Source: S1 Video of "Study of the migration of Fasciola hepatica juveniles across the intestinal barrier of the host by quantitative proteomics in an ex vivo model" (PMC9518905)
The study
The authors set up an ex vivo model of the early contact between newly excysted juveniles of the liver fluke Fasciola hepatica (FhNEJ, Italian strain) and the host gut, and compare the proteins of juveniles from this model with those of juveniles incubated alone.

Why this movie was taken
It documents the ex vivo model. Duodenum and jejunum from fasted 12-week-old male C57Bl/6 mice were flushed with PBS, about 2,500 actively moving FhNEJ in 200 µl excystment medium were put into the lumen, and both ends were ligated. The intestines were incubated in RPMI in 60 mm dishes at 39°C and 5% CO2 for 2.5 h and checked under a stereomicroscope. Single view, with no fluorescent marker or stain described; the frames carry no labels. The moment of filming within the incubation, frame interval, playback speed and scale are not given. The round objects at the left are not identified in the paper.

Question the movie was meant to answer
Where are the juveniles relative to the intestine in this preparation, and how do they behave?

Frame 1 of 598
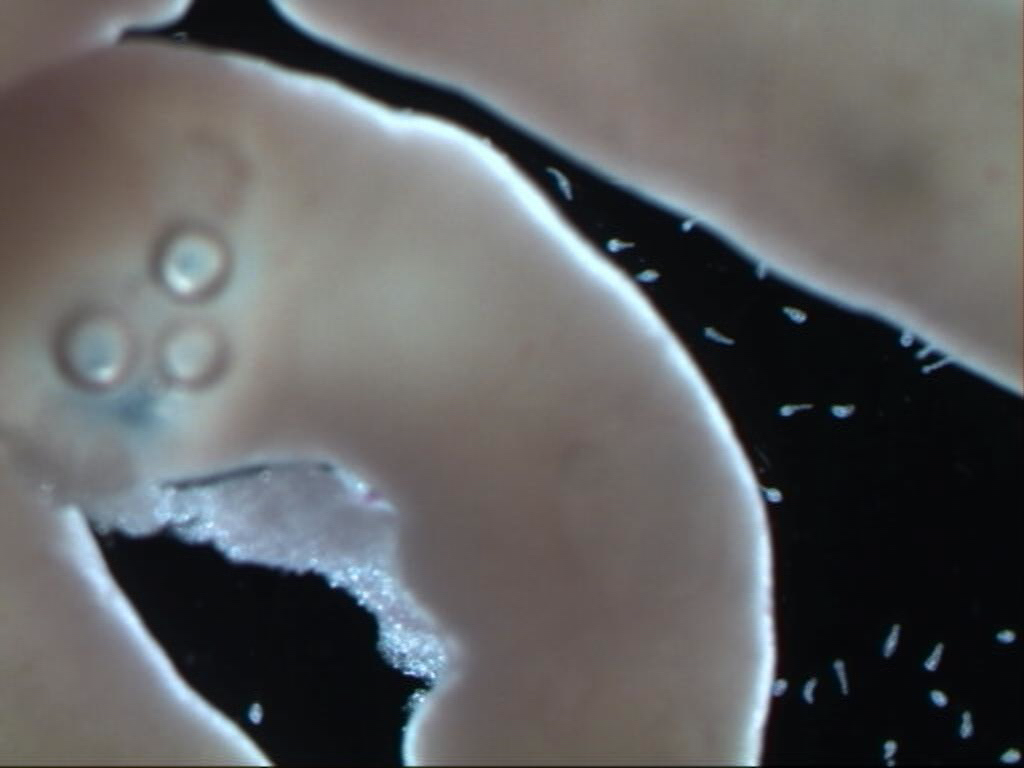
Newly excysted *Fasciola hepatica* juveniles are already outside the mouse gut. About two dozen lie in the medium between the intestinal loops, although the inoculum was placed in the ligated lumen. The opaque loops are small intestine bounded by their outer, serosal surface, and the ragged, glistening tissue along one inner curve is probably mesentery or fat.

In an infected host, metacercariae excyst in the small intestine, and the juveniles cross mucosa, muscle and serosa within hours to reach the peritoneal cavity and then the liver. Other work attributes this crossing to muscular probing, suckers and secreted proteases such as cathepsins B and L. The dish medium stands in for the peritoneal cavity, so the model asks what this crossing changes in the worm's proteins.

The juveniles range from compact ovals to pear shapes with a narrow extension and slender, curved bodies, as expected of soft worms caught at different phases of elongation and contraction, though movement cannot be judged from one frame. Several touch the serosal margins, and a few project from the edge of the neighbouring loop. These could be emerging, or simply resting against it. Crossing the wall is the expected route, but leakage at a ligature or through damaged tissue remains possible. Juveniles still inside the opaque wall or lumen would be hidden.

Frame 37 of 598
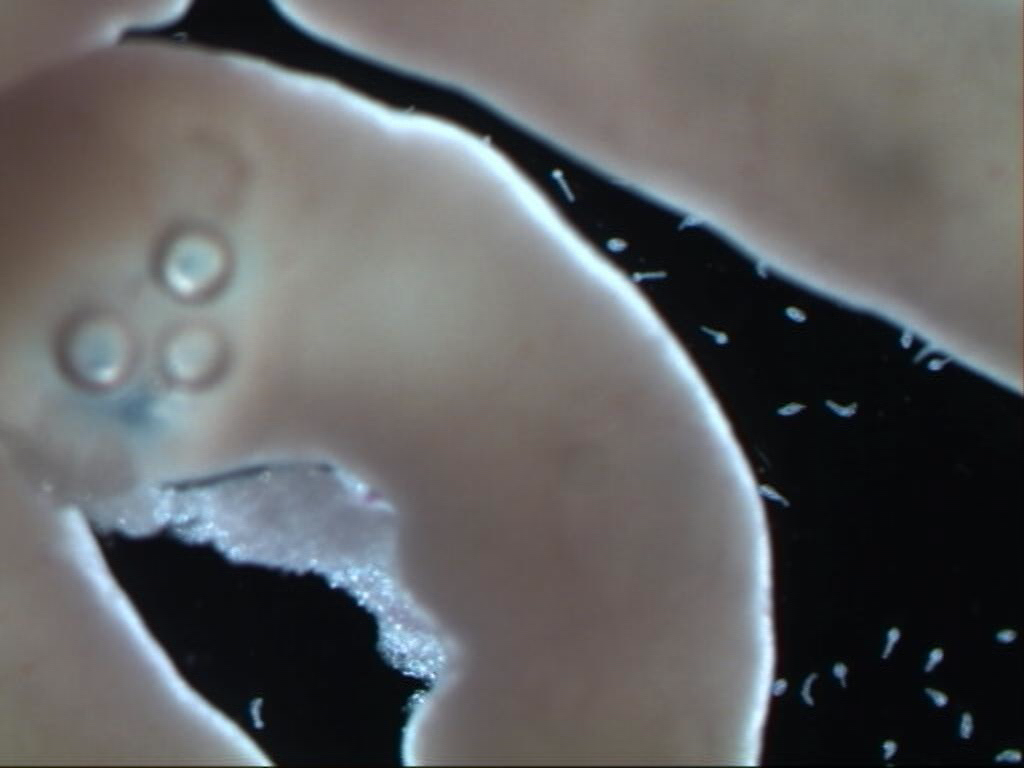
The juveniles outside the gut are alive and exploring with their whole bodies, which confirms that the varied shapes in the first frame were phases of a movement cycle. Each worm changes on its own schedule: one near the serosa goes from an oval to a slender rod while its neighbour withdraws a narrow extension and rounds up. Another at the serosal margin stretches out into the medium, and the lone juvenile in the inner space lengthens and bends.

Flukes have no rigid skeleton. Circular muscle probably squeezes the body long and longitudinal muscle shortens it, with one-sided contraction producing bends. Net travel is small, perhaps because the suckers find little to grip or are holding one end in place. In tissue, the same extension and retraction would help push the worm forward.

Juveniles along the neighbouring loop also change shape, but none clearly emerges from the wall. The loops show no visible peristalsis, so gut contraction does not explain these movements.

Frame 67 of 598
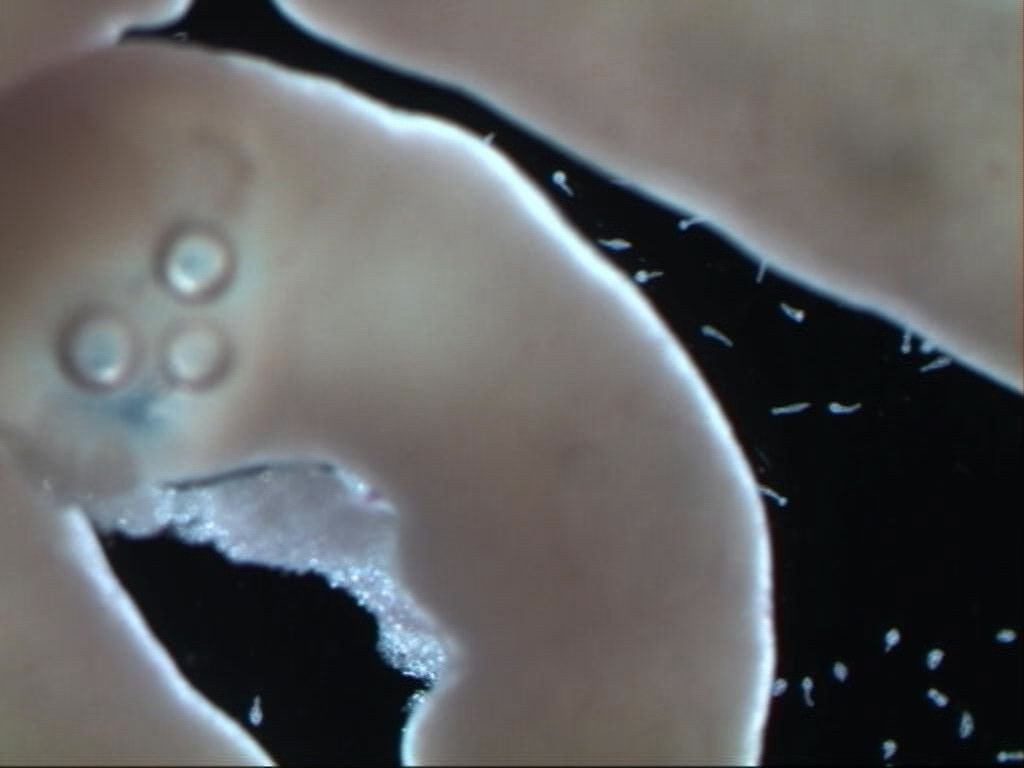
The juveniles keep cycling through extension and contraction almost on the spot, and several have reversed phase. The oval near the curved serosal margin has drawn out into a spindle, while the rod beside it has gathered into a rounded body with a narrow extension. Farther out, one short worm becomes a long rod as its bent neighbour bunches up at one end. These pear shapes suggest that each body region contracts separately: squeezing one part probably displaces nearly incompressible tissue and fluid into another, so one end swells as the other thins.

At the neighbouring loop, one juvenile now stands out as a straight rod, but its base stays at the edge, so this is elongation rather than demonstrated emergence. Another, at the curved margin, ends in a knob held away from the wall on a thin stalk, perhaps with the near end anchored. Higher along that margin, a faint nub lengthens into a small projection, probably another juvenile partly hidden by the edge. The lack of clear directed travel suggests that extension alone gives little progress here without effective, alternating grip. The intestinal wall barely moves.

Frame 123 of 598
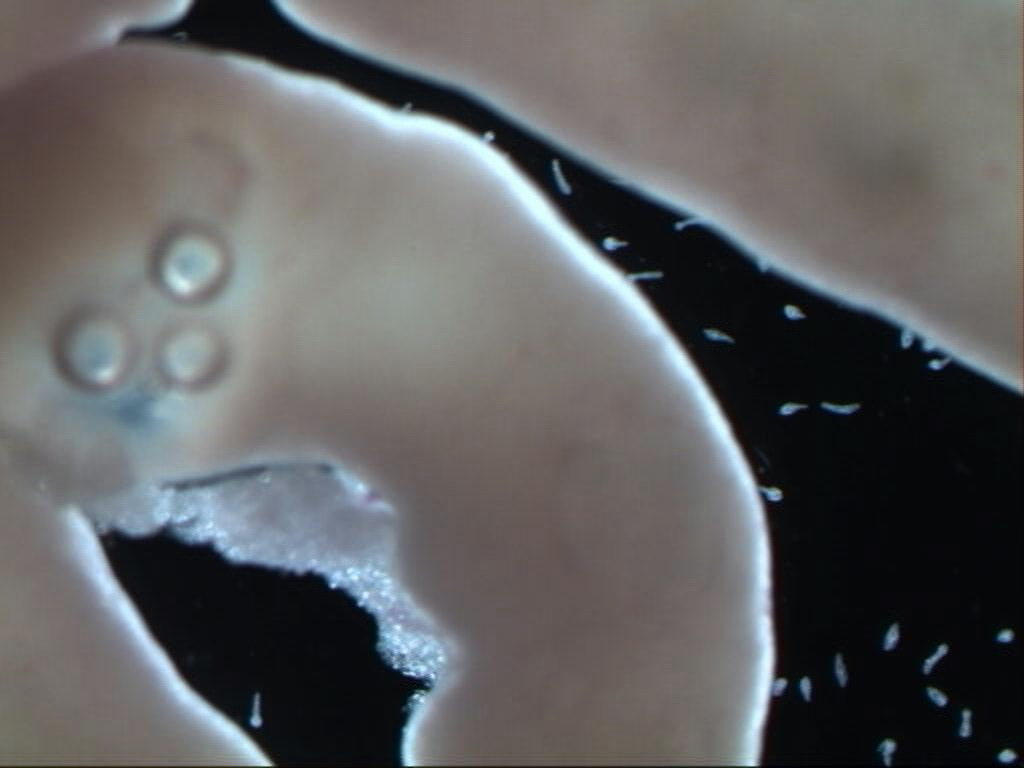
The juveniles are completing the other half of their cycle: body mass gathers into one end, the thin remainder is drawn in, and the compact worm then stretches out again. The knobbed juvenile near the curved serosal margin shows this, rounding into an oval before extending as a rod, while its spindle-shaped neighbour lengthens and then bunches up. The paired worms farther out swap states, which suggests each worm has its own neuromuscular rhythm rather than a shared response to the medium.

The straight rod on the neighbouring loop shortens back to a nub at the serosal edge, which argues against steady emergence. Nearby, another juvenile contracts, then reaches out and curves along the serosa, perhaps probing it. The stalked knob moves back toward the wall as its stalk shortens, supporting anchorage at the near end.

The small projection farther up the curved margin stretches into a rod and then knobs at its free tip, the same stroke the free worms make, so it is a juvenile. A second, fainter nub shows just below it by the end. Either could be emerging, or extending from behind the edge.

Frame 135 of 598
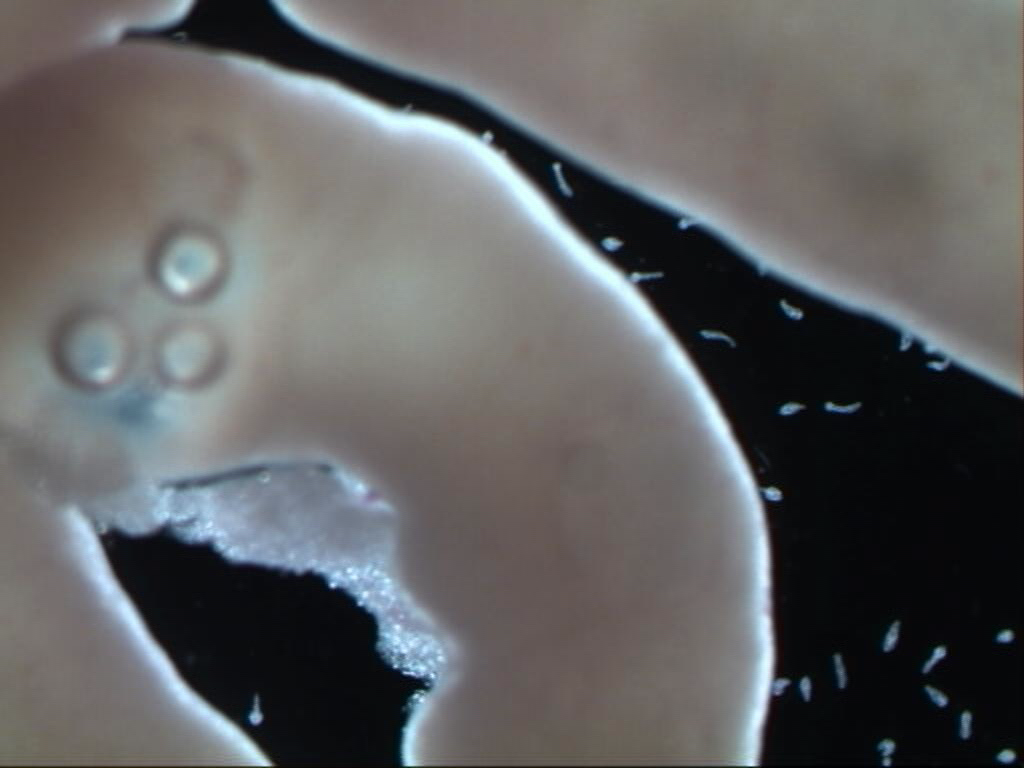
The juveniles move through only part of their cycle here, so the order of a single stroke can be followed. In the free worm between the loops, which was broad at one end with a short narrow tail, the swelling flattens steadily as the body lengthens into a thin, curved rod. This fits circular muscle squeezing the thick region and displacing its contents along the body. The oval near the curved serosal margin does the reverse, drawing in its narrow extension.

Shortening seems to begin locally. The long rod of the outer pair thickens into a knob at one end while the rest stays slender, so longitudinal contraction probably starts there rather than along the whole body.

The juvenile curved along the neighbouring loop's serosa pulls back slightly, its free tip swelling into a knob while the remainder stays against the wall. That favours brief probing over steady exit, though its attachment is hidden. No juvenile clearly crosses the wall. The neighbouring loop itself starts to shift bodily into the medium, all along its visible edge and without a travelling constriction, probably through a change of muscle tone or settling.

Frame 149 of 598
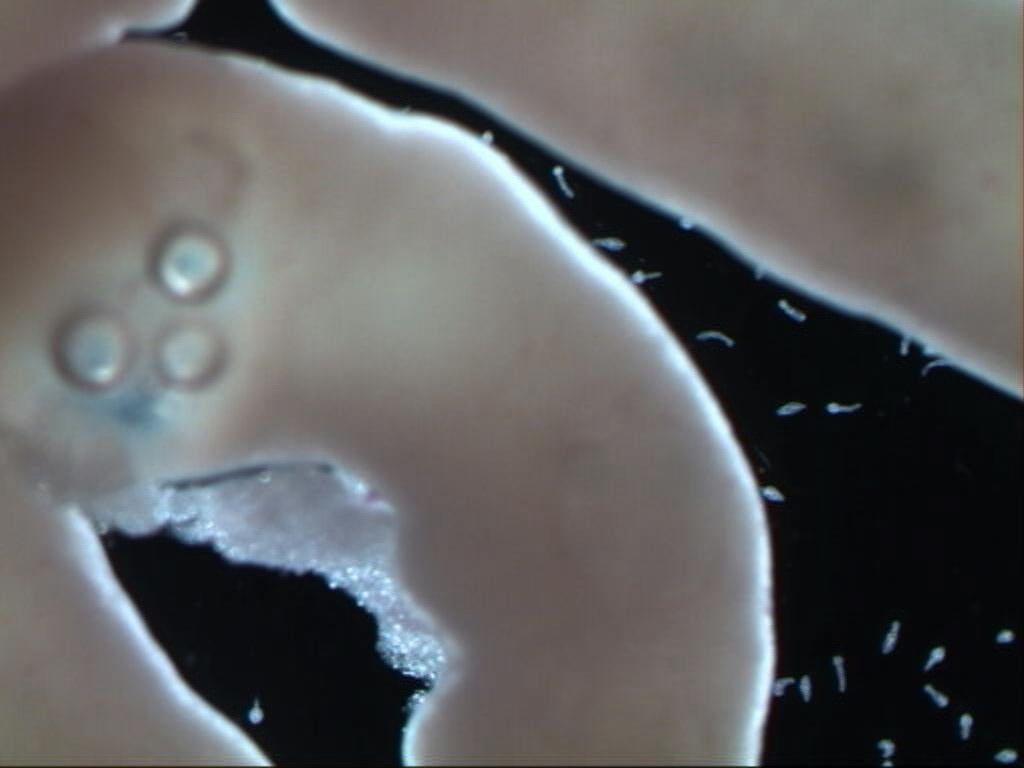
The juveniles are switching between strokes, and local thickening precedes whole-body shortening. In the outer pair, the long rod gathers its mass into a distinct knob at one end while the rest stays a thin tail. This supports longitudinal contraction starting at one end and spreading. Its oval neighbour does the opposite, narrowing into a spindle, as does the oval near the curved serosal margin, which tapers at both ends as circular muscle probably squeezes its middle.

The free worm between the loops stays long but changes from a gentle S to a single arch, so bending can proceed without shortening, probably through longitudinal muscle contracting along one side. In the inner space, the lone juvenile draws in its thin extension and becomes compact.

The juvenile on the neighbouring loop that had pulled back into a knob sinks further toward the edge, partly because the loop is still advancing over it. Farther along the same serosa, a different juvenile in the cluster opens from a compact body into a slender arc, its reach staying close to the wall. The worms barely change place and none clearly emerges.

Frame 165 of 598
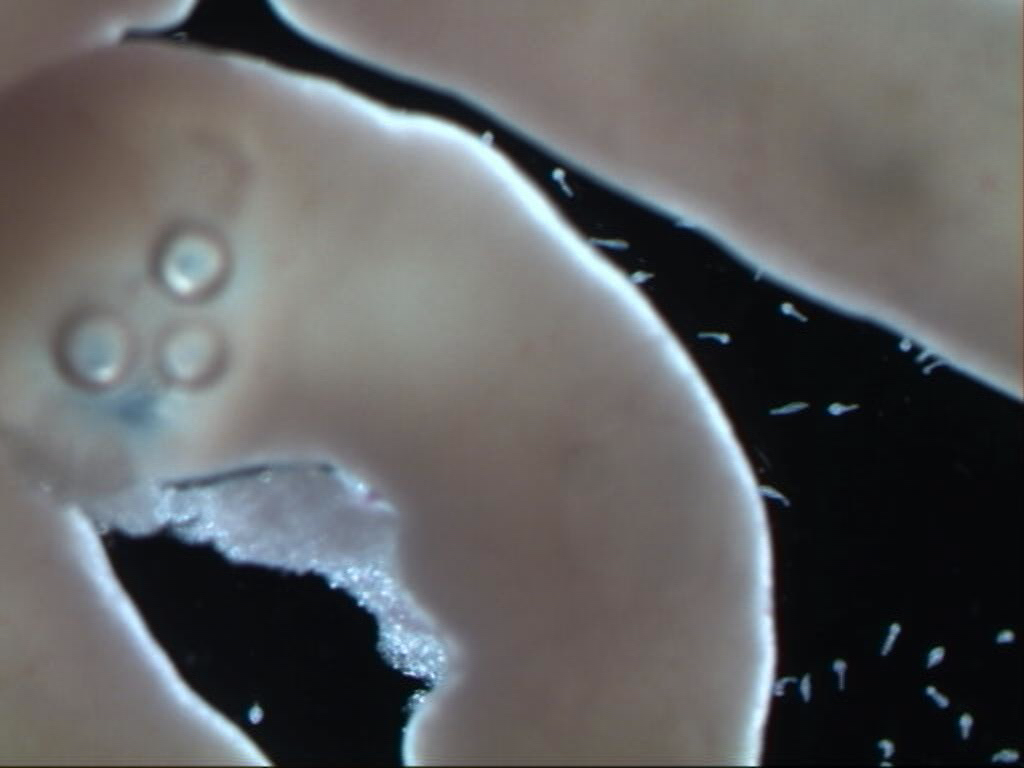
The juveniles continue their independent strokes, and a bend can now be seen giving way to shortening. The free worm arched between the loops gathers a knob at its end farther from the curved loop, then shortens and straightens. Its longitudinal muscle is probably active around the whole circumference rather than on one side. A worm nearer the neighbouring loop also goes from a rod to a knob with a thin tail, again consistent with contraction starting at one end.

Extension proceeds alongside this: the spindle of the outer pair lengthens steadily while its knobbed partner changes little. On the curved serosal margin, a compact juvenile draws out into a slender arch reaching into the medium, with its near end still at the wall.

At the neighbouring loop, a projecting knob flattens back against the edge. The loop has advanced by about a fifth of an extended worm's length since this shift began, so the knob may be partly covered rather than withdrawn. In the cluster farther along, the arched worm begins to knob at its free tip, while a second worm beside it, until now only a nub, reaches out.

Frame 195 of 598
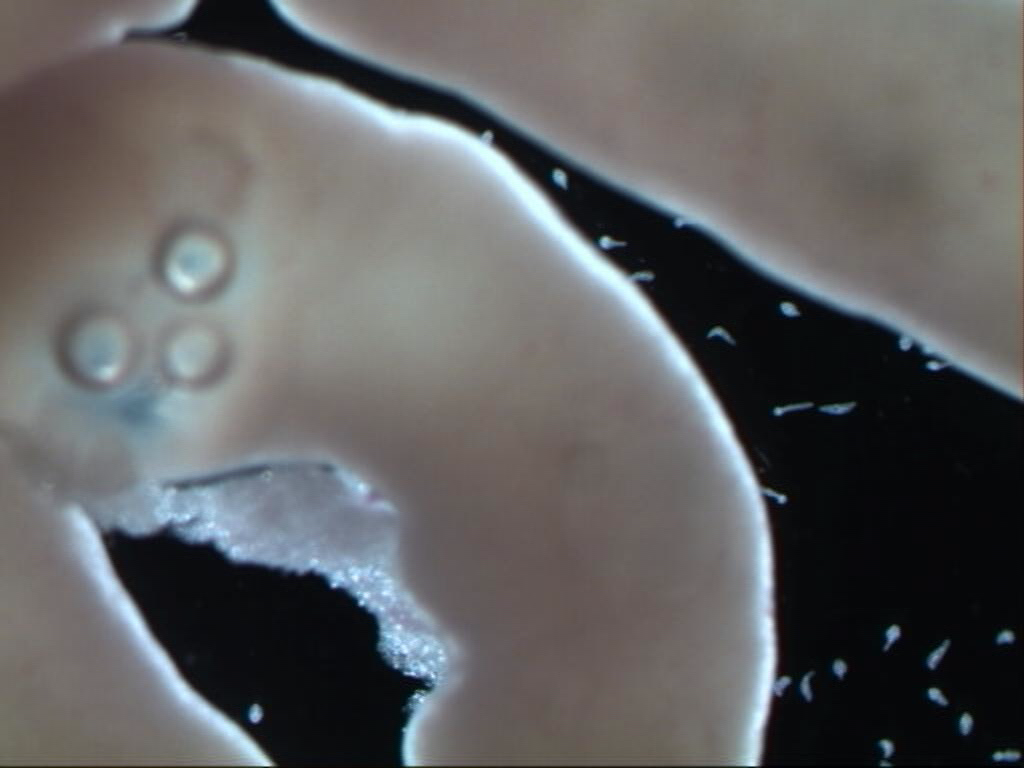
The juveniles pass directly from one stroke to the next. The free worm between the loops draws in its tail until it is a short comma, bends into a crescent, then lengthens again as an arch. Bending therefore starts while the worm is still compact, so longitudinal muscle along one side probably stays active as circular muscle begins to stretch the body.

The outer pair swaps roles again: the knobbed worm spreads its swelling into a spindle, while the former spindle becomes a thin rod with a knob at one end. A juvenile at the curved serosa straightens from its arch and gathers a knob at the tip away from the wall, whereas a rod higher along that margin gathers its knob on the wall side. Wall contact therefore does not seem to dictate which end swells; body polarity might. The lone worm in the inner space stays a quiet oval, so strokes can pause.

Along the neighbouring loop, one tiny projection disappears and another forms a small hook at the edge, again without clear emergence. The loop is now sliding slowly back, so the vanished projection really withdrew and was not simply covered.

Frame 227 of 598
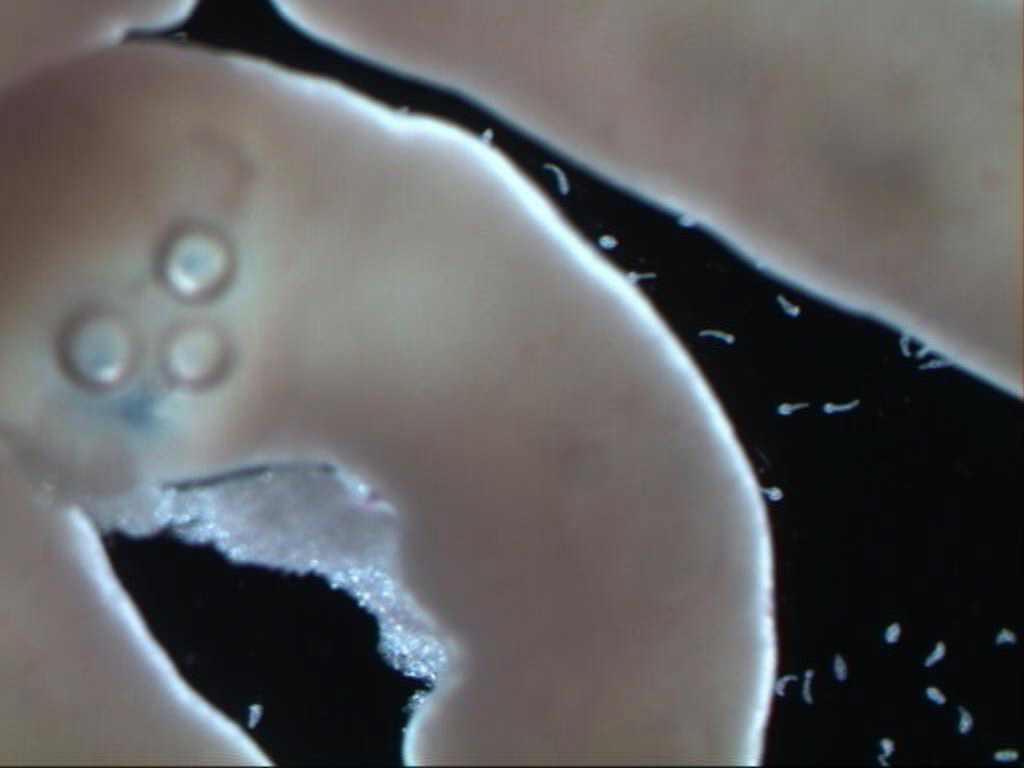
Individual juveniles seem to start contracting from a preferred end. The free worm between the loops opens its arch into a long, shallow curve, then thickens at the end farther from the curved loop, the same end that swelled in an earlier stroke. This strengthens the idea that body polarity sets where longitudinal contraction begins, although head and tail cannot be told apart here.

Both members of the outer pair now carry knobs facing the curved loop: one keeps its knob and shortens, while its spindle-shaped partner first thins and then swells at that end. Elsewhere, a compact juvenile in the narrow gap stretches into an arch as the knobbed worm beside the curved serosa withdraws its tail and rounds up, so the worms' rhythms remain independent.

At the neighbouring loop, the compact bodies extend into several slender, curved worms, confirming a cluster there. The projection that had vanished from that loop's edge begins to show again as the loop recedes, so it may be uncovered as much as reaching. The body high on the curved margin protrudes slightly farther. Neither shows a crossing.

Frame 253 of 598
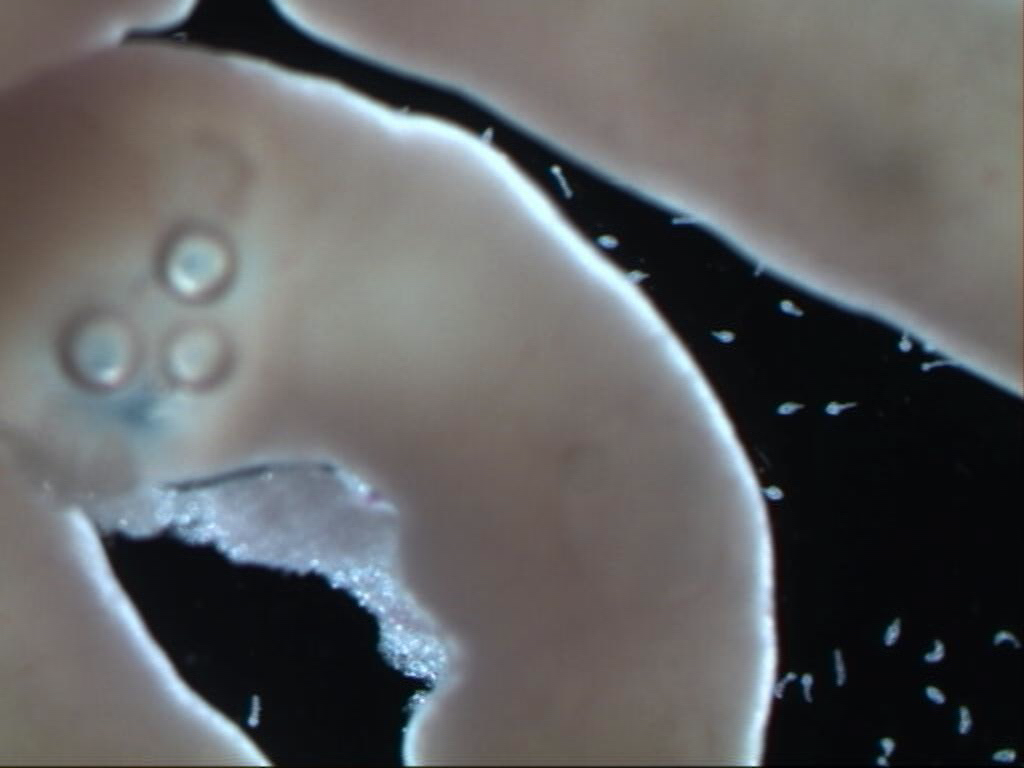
The free juvenile between the loops finishes shortening around one end. Its swollen end, farther from the curved loop, hardly moves while the thin remainder is steadily reeled in, leaving a compact pear. Longitudinal muscle is probably pulling the body toward this end, held by a sucker or simply by the drag of its larger mass. Both members of the outer pair likewise shorten their tails while their knobs stay put.

A juvenile near the neighbouring loop shows how a stroke turns over: its bulk shifts from one end, through a dumbbell shape, to the other. It ends with the knob where it formed in its two earlier shortenings, and the bulk lay at the opposite end while it was extending. Mass therefore probably passes along the body in each stroke, with the same end always swelling for the shortening phase.

Elsewhere, the arch in the narrow gap straightens into a rod, and a worm in the distant group elongates. On the neighbouring serosa, a flattened body becomes a slender rod and a tiny projection lengthens, while one clustered worm gathers into a knob. These are reaches and withdrawals, not demonstrated exits.

